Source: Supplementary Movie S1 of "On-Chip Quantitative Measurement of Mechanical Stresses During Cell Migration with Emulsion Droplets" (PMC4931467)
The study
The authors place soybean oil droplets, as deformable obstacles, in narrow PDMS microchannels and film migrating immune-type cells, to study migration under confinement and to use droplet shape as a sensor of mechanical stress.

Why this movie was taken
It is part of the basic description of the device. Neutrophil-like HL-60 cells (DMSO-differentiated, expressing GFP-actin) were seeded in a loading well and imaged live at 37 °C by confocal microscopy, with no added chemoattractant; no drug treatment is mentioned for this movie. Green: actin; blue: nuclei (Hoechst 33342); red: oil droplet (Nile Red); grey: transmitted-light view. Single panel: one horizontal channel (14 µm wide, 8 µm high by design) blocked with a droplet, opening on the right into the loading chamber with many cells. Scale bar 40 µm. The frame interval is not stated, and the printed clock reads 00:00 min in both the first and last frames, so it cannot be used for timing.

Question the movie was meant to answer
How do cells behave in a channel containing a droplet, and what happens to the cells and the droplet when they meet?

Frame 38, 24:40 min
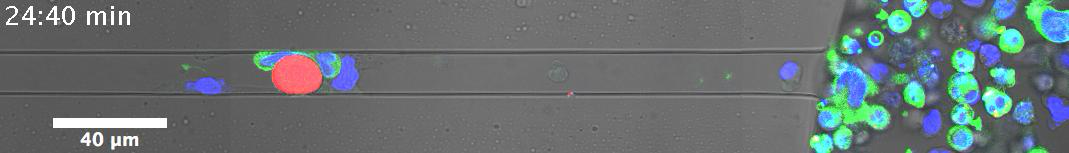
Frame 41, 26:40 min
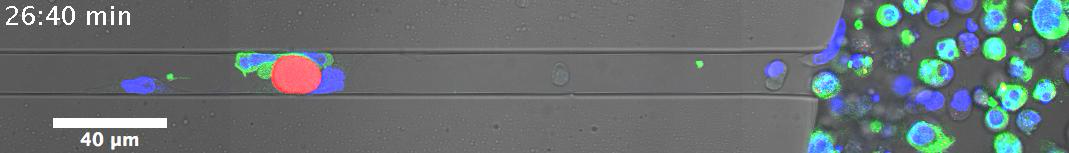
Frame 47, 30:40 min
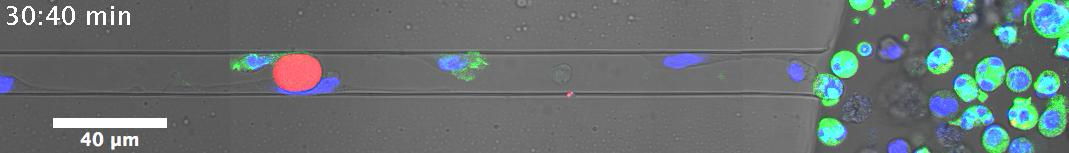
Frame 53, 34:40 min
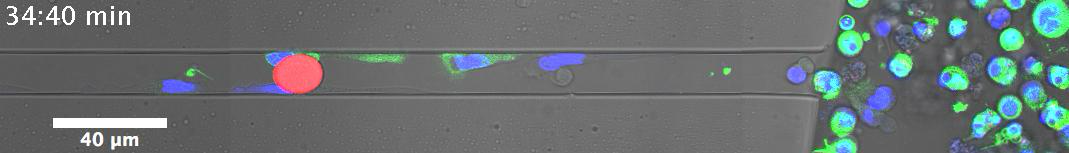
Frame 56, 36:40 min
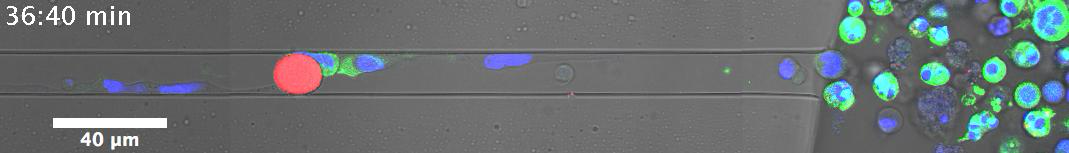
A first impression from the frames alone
A Hoechst-stained nucleus seems to cross the droplet gap as two widely separated bodies that later rejoin. Seen: one Hoechst-bright, GFP-dim nucleus flattens in this gap (frames 42-47). A body emerges and moves well ahead (frame 52) while a second is still leaving the droplet. The rear body then catches up, and one compact nucleus is present by about frames 58-60. Established: differentiated HL-60 nuclei can be lobed, with lobes joined by thin chromatin bridges. Inference: the gap may sort a lobed nucleus one lobe at a time, at about 20 µm separation, and the cell then re-compacts it. That would be extreme, apparently reversible nuclear extension, with possible risk of envelope rupture or DNA damage.

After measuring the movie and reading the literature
A two-part nucleus passes an obstacle in instalments
In one crossing, a neutrophil-like cell (probably a single cell) whose DNA already looked two-part before it met an oil droplet slipped the two parts through the gap one after the other, up to about 20 µm apart with no visible DNA between them, and they came together again within about seven minutes.

The test that would show one stretched nucleus came out negative. No Hoechst bridge is visible in the gap (mean at most 0.9 grey levels in frames 50-52), although the same measure finds a strand behind the first cell (17.9). A membrane or lamina test cannot be run. So the two-body passage is seen; that it is one continuous nucleus is not shown.

What is seen is one event. Of three GFP-dim nuclei that cross the droplet in this movie, one comes out as two distant bodies. It enters at frame 21 and reaches the droplet at frame 38. From frame 48 one body lies ahead while the rest is still flattened beside the droplet. The clear space is 17 µm in frame 50, 20 µm in frame 51 and 17 µm in frame 52, then 8 µm in frame 55 and 2.5 µm in frame 56. One mass remains from frame 58, about seven minutes after the split appears.

It is probably one cell. No other GFP-dim nucleus is near: the next is about 120 µm behind in frame 46. The two bodies hold about as much Hoechst (80-101k, frames 52-56) as the nucleus at the droplet (84-96k, frames 38-46). Only the front body has a cell front ahead of it, and one long tail follows. Against this, Hoechst sums of this one nucleus vary about twofold with focus and saturation, and in frames 66-68 a body moves away from a fuzzy one, so two cells remain possible.

The droplet alone did not make the two parts. At 90-110 µm before contact the nucleus shows two halves with a cleft, 52:48, and it is two-lobed again in frame 37. In other frames it looks compact. Later the bodies measure about 57:43, but the balance reverses in frame 56. Lobes of one nucleus and two nuclei in one cell cannot be told apart.

Nothing supports rupture or damage. Faint Hoechst in frames 68-84 is followed by a bright nucleus in frames 86-87. The mass does not stay compact either.

The event does not repeat in S2, and S3 has no crossing. The source paper reports reversible elongation and shows one continuous nucleus. The nearest paper I opened describes neutrophil nuclei entering barriers by one pre-existing lobe, neighbours following. What is left as new is the distance, in one cell, and only under the unproven single-nucleus reading.

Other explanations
1. Binucleate cell or daughters still joined (about 33%, inside the single-cell reading). For: near-equal halves, two stacked bodies at entry in frame 21, entry total (about 110k) above other GFP-dim nuclei (about 63-85k), no bridge. Against: one compact mass in frames 23, 34-36, 39-41; apparently three parts in frame 66. Not excluded.
2. Two cells in tandem, entering as a tight doublet (about 22%). For: separated bodies without a bridge, cleft in frame 26, and a body moving off leftwards from a fuzzy one in frames 66-68. Against: no second body seen reaching the droplet, no front ahead of the rear body, rejoined mass no brighter than one nucleus (saturation and overlap weaken this). Not excluded without a membrane marker.
3. Focus, tiling or compression artefact (about 3%). Focus explains dim frames 48-50 and compression probably the square-ended streak in frame 57, but two clear bodies persist through frames 52-56.
4. Chromatin release or death after crossing: Hoechst turns faint in frames 68-84, but bright textured Hoechst returns in frames 86-87, which fits a focus change. Not supported.

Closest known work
Nearest: PMC6250837 (opened in passages), a review stating that neutrophils penetrate a barrier with one pre-existing lobe, followed by elongation of that lobe and its neighbours and a remodelling phase; lobes about 2 µm, joining segments about 0.5 µm. Same: sequential entry and reshaping. Left as new: only the distance (up to about 20 µm, one event), and only if it is one nucleus.
PMC10309577 (opened in passages): neutrophils with more than two lobes cross narrow channels faster; cites Rowat 2013 that lobulation is not needed in HL-60 for 5 µm constrictions. Different: transit speed.
PMC12140350 (opened in passages): neutrophils under a deformable liquid-liquid interface, some with lobes at distinct positions along the cell. Closest in setting; no split and rejoin at an obstacle in the passages.
PMC6288403 (opened in passages): review saying lobe dynamics during migration were largely unexplored.
PMC6257957 (opened in passages): HL-60/S4 through 5 µm pores alters inactive chromatin; no lobe-by-lobe imaging in the passages.
PMC6627020 (seen in search only): stepwise nuclear deformation and recoil in HT1080.

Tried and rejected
Repeated or spliced frames: none. Chromatin bridge: none, with positive control. Intensity at rejoining as a test for two whole nuclei: no rise, weakened by saturation and overlap. Size match of halves before and after: agrees in frames 52-54, reverses in frame 56. Dispersal or death: not supported, bright Hoechst returns in frames 86-87. Dependence on the droplet: weakened, since the first GFP-dim cell trailed a small Hoechst-positive piece (about 10%) before reaching the droplet in frames 22-24, joined by a visible strand. Repeat in S2: not found; S3 has no crossing. Nucleus near the entrance as focus control: moved out of the window, not used.

